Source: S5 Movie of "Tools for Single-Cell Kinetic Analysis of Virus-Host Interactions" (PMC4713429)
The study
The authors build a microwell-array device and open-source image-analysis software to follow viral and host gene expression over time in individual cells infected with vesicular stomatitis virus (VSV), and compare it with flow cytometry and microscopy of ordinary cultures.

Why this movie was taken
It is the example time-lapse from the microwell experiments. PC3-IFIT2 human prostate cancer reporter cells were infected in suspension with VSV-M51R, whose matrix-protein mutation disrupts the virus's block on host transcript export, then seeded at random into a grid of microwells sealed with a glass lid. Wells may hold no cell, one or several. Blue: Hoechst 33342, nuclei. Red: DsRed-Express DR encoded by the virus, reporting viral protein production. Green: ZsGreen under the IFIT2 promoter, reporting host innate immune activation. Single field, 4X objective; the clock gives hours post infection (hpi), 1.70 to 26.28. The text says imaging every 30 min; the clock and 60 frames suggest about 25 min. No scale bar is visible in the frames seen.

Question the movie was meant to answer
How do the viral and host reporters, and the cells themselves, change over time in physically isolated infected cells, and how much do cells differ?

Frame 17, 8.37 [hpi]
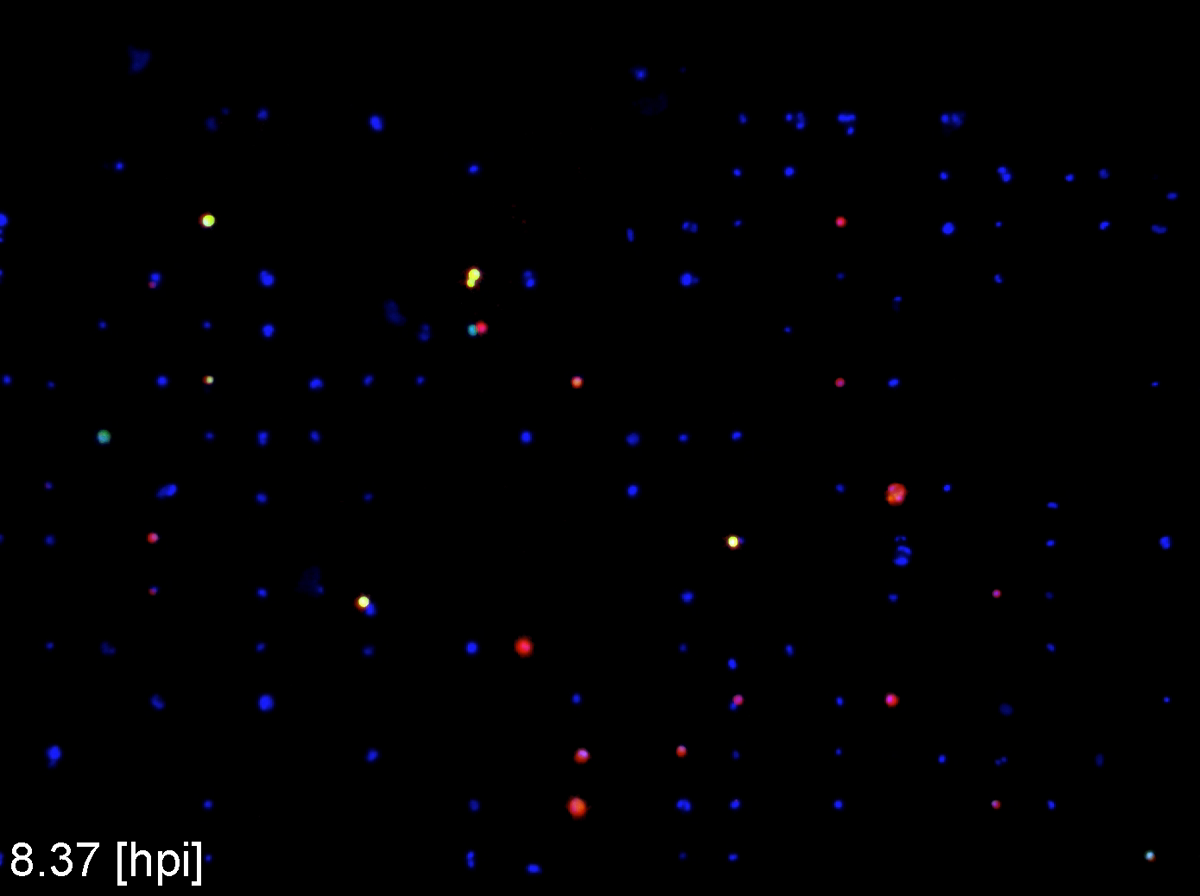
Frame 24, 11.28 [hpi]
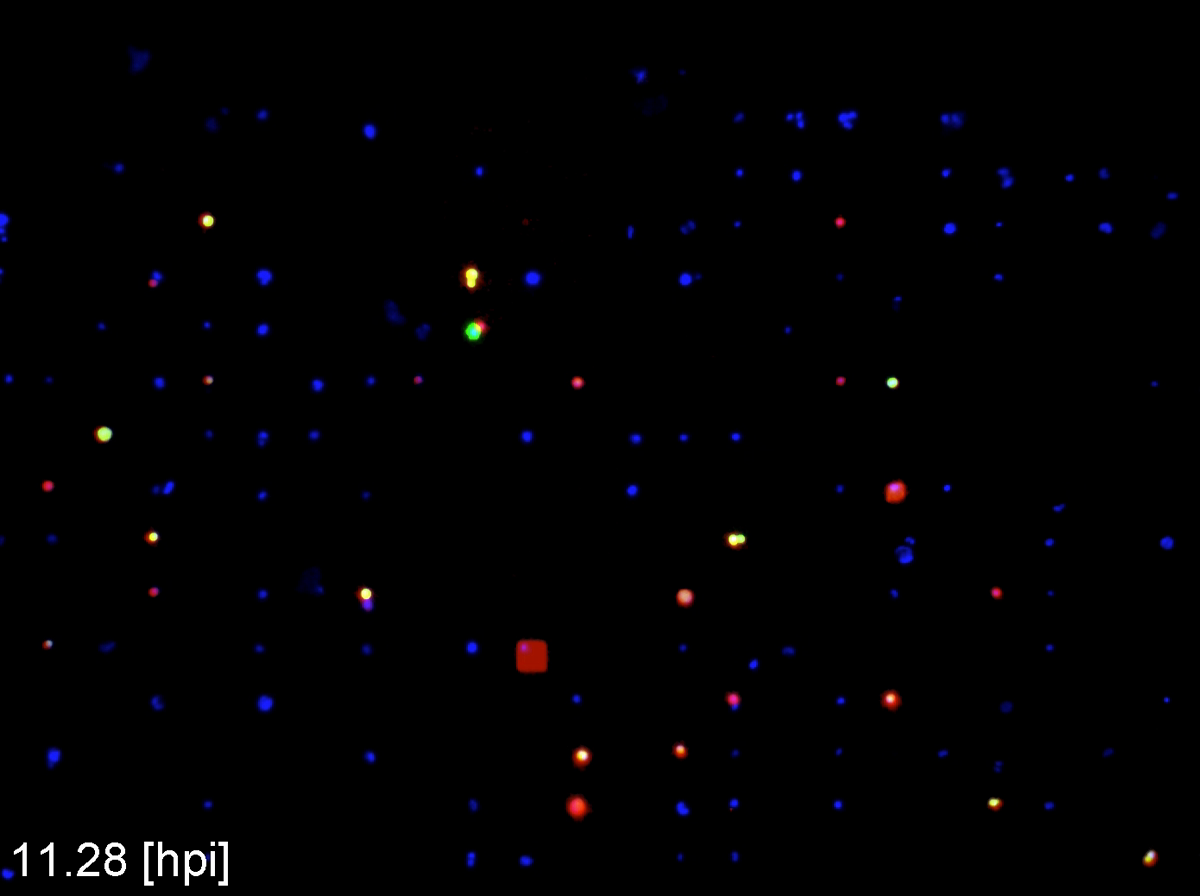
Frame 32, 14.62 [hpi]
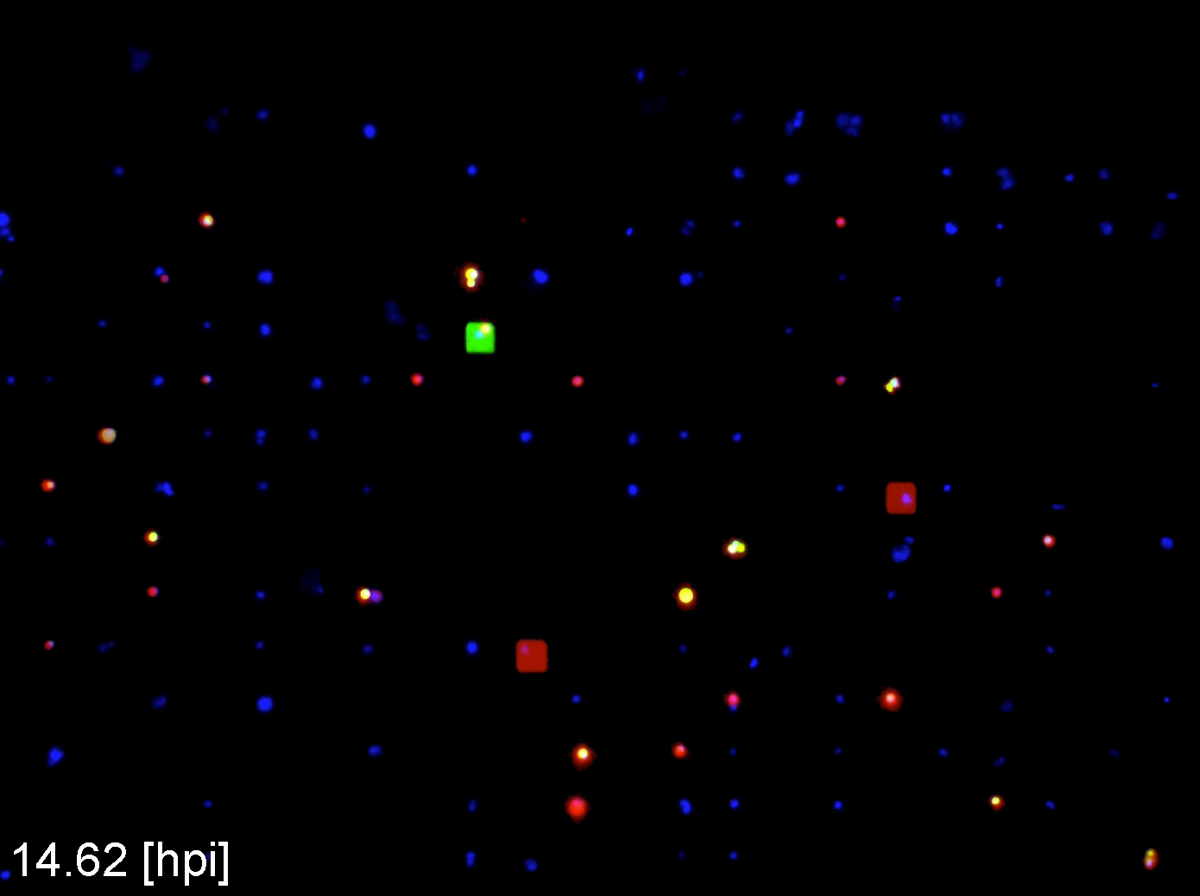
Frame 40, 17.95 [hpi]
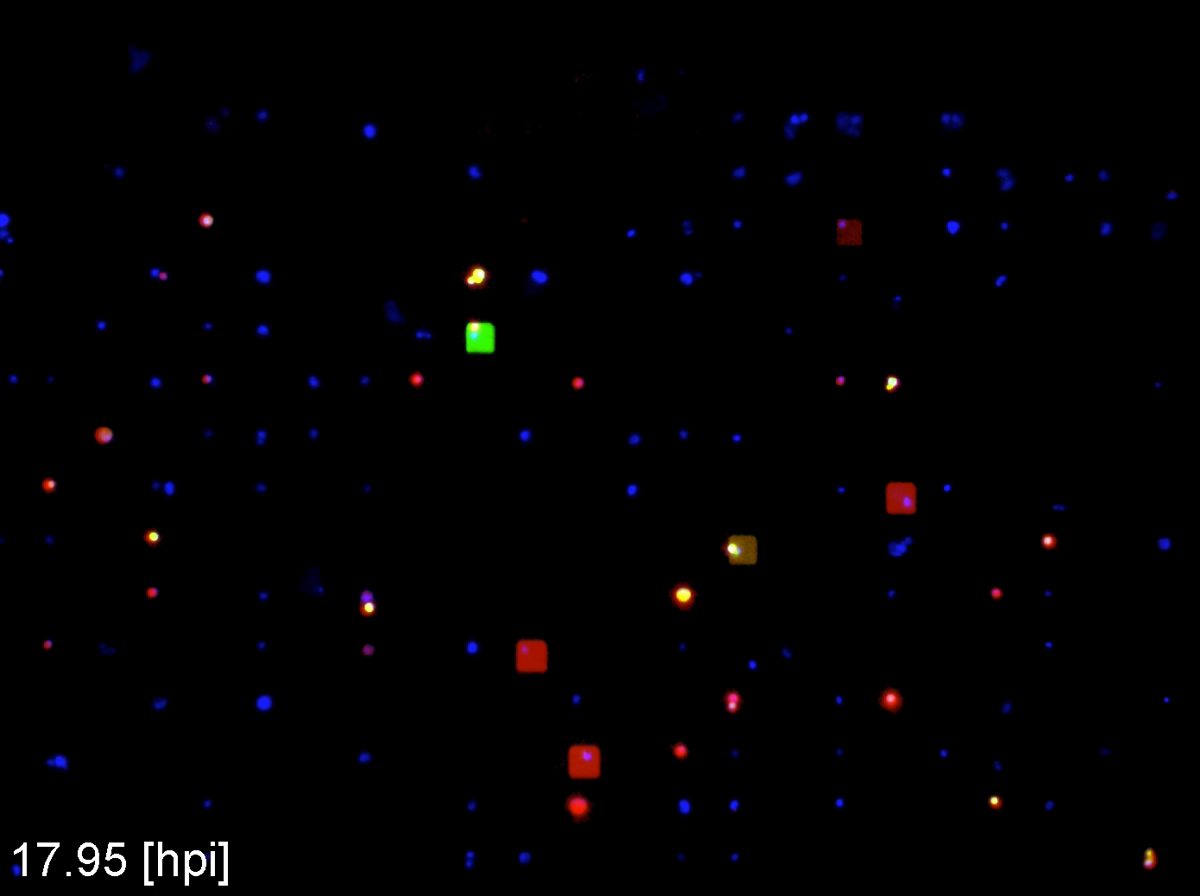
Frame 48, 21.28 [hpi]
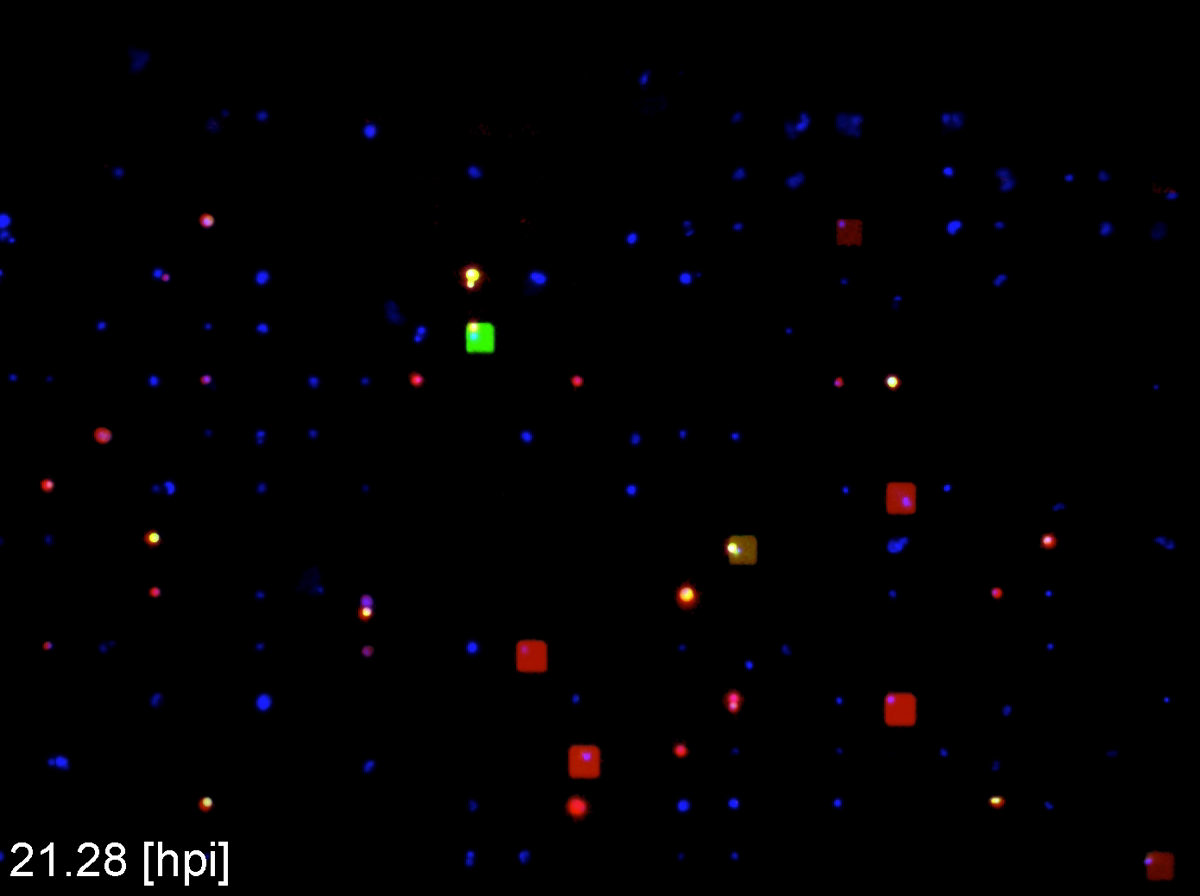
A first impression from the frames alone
A DsRed-negative responder accumulates far more ZsGreen than DsRed-positive cells release. Frames: this cell turns on at 8.37 hpi and is intense by 9.20. When it lyses by 14.62 it fills its whole well with near-saturating ZsGreen, whereas pools from doubly positive cells are mostly DsRed or contain modest ZsGreen. Inference: if wells have equal volume, each pool acts as a rough assay of total cell content, which is less affected by the saturation of compact cells. The comparison suggests that productive viral expression caps host reporter output even with M51R, while a cell without detectable viral protein can express it fully. The low ZsGreen in some pools may also reflect loss before death, so peak output is not compared directly.

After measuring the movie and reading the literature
One virus-marker-negative cell spills most antiviral reporter
One cell with no detectable viral marker burst and left a brighter pool of antiviral reporter than 13 other burst wells in the same field, but it is a single case, and the paper's larger data sets are mixed on whether such cells generally respond more.

This rests on one cell. In a sealed two-cell well, one cell turns on the viral DsRed reporter early. Its neighbour stays DsRed-negative, switches on IFIT2-ZsGreen at 8.37 hpi and brightens fastest of six responders compared. At 14.62 hpi it bursts and ZsGreen fills the well, while the red partner stays intact. The pool holds its brightness to the end, and its faint red is what pure-green pixels show.

The ranking is real: brightest green of 14 pool-filled wells. After removing colour mixing in nine of the others, five have no measurable ZsGreen and the greenest reach 90 and 104 display units, against 243. These are not protein amounts: the display is non-linear and the green pool is near clipping.

Does productive infection cap the response? The tests needed - raw intensities, many marker-negative lysing cells, interferon controls - could not be run. Available evidence is mixed. In favour, three doubly positive wells were at or near their green maximum just before bursting and still left weak green pools, so prior loss does not obviously explain them; in four others green had already fallen by more than 15%. S7, from single-cell wells, has one outlier that is brightest in GFP with RFP near zero, though it often crosses the RFP threshold. Against, across nine M51R comparisons in Figs 6 and 7, virus-marker-negative responders average more GFP than double positives in four and less in five. In ordinary culture GFP tends to rise with RFP and the brightest cells at 16 h are RFP-positive. Another doubly positive cell saturates both channels. A general cap is therefore not shown.

The best account is an extreme responder whose viral expression was blocked, aborted or too dim to detect. Defective genomes, prior activation and interferon from the touching infected cell are untested. The nearest paper I opened found that the two highest-interferon cells in an influenza data set lacked the NS gene; VSV defective genomes are known to trigger RIG-I. The source plots this cell class and records lysis, but in the passages I read does not measure released amounts; Figs 1-5 and three movies were not opened. What remains new is one VSV-M51R example, with a lysed-well pool that shows a contrast hidden by saturation in intact cells.

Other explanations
(1) Viral expression generally caps the host reporter even with M51R: about 15%. For: 1 of 1 marker-negative pool here is brightest; the S7 outlier; o50, red36 and y36 pools low without clear earlier loss. Against: [+,-] means higher in only 4 of 9 comparisons, positive RFP-GFP trend in 2D.

(2) Interferon from the touching DsRed-positive neighbour: about 25% as a contributor. For: it turned red about 2.9 h earlier. Against: S7's outlier is from wells described as single-cell. Not tested here.

(3) Abortive or defective-particle infection: about 35% as the hidden cause. Untested.

(4) Pre-active cell or reporter variant: about 20%. For: some cells are green at 1.42 hpi. Against: this cell was dark until frame 16.

(5) Larger cell: possible contributor. Its Hoechst sum is at the 65th-75th percentile in five of the six frames where it was resolved or nearly so, so it is not exceptional; cell volume was not measured.

(6) Loss of ZsGreen before lysis in the others: partial. Of 10 other wells with a usable trace, 4 had fallen more than 15% from peak before lysis (r45, r55b, r58, r60); o50, red36, y36, redA, r36top and r55a had not (within about 5%).

(7) Display artefact: does not explain the ranking; makes the size of the difference untrustworthy.

(8) DsRed present but too dim: possible.
The probabilities for contributing causes overlap.

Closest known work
Nearest opened: PMC6600203, influenza single-cell virus sequencing; the two cells with most IFN lacked the NS gene. Same idea of an extreme responder with defective viral expression; different virus, RNA readout.

PMC4713429 (source, opened): plots GFP+RFP- cells; released pools not compared in what I read.

PMC6798124 (opened): influenza; many ISGs lower in infected than bystander cells. Same direction; intact viral antagonist, sequencing.

PMC8119886 (opened): VSV defective genomes trigger RIG-I, including M51R stocks; passages read not single-cell.

PMC12846485 (opened): PC3 resistance to VSV including M51R, constitutive NF-kB; passages read are bulk.

PMC4984635 (abstract only): VSV with defective particles, spread from single cells.

Left as new: one VSV-M51R cell whose lysed-well pool shows the contrast past cell saturation.

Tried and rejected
Corrected from my first version: I had said [+,-] means exceed [+,+] only at 18 hpi in 2D; the full count is higher in 4 of 9. I had also treated similar saturated areas as evidence of similar content; c10/y36 (106 px) gave a much weaker pool, so that proxy is withdrawn.

Measurable DsRed in the green pool: rejected, R/G as in pure green. Bleaching behind the low-green pools: unlikely. Repeated frames: none found. Linear reading of pool values: rejected. Isophotes with wrong y-centres redone. First trace box offset, not used before lysis. Other bright marker-negative cells here: in the readable part of a truncated list, five objects began green first and all five later passed the red threshold.

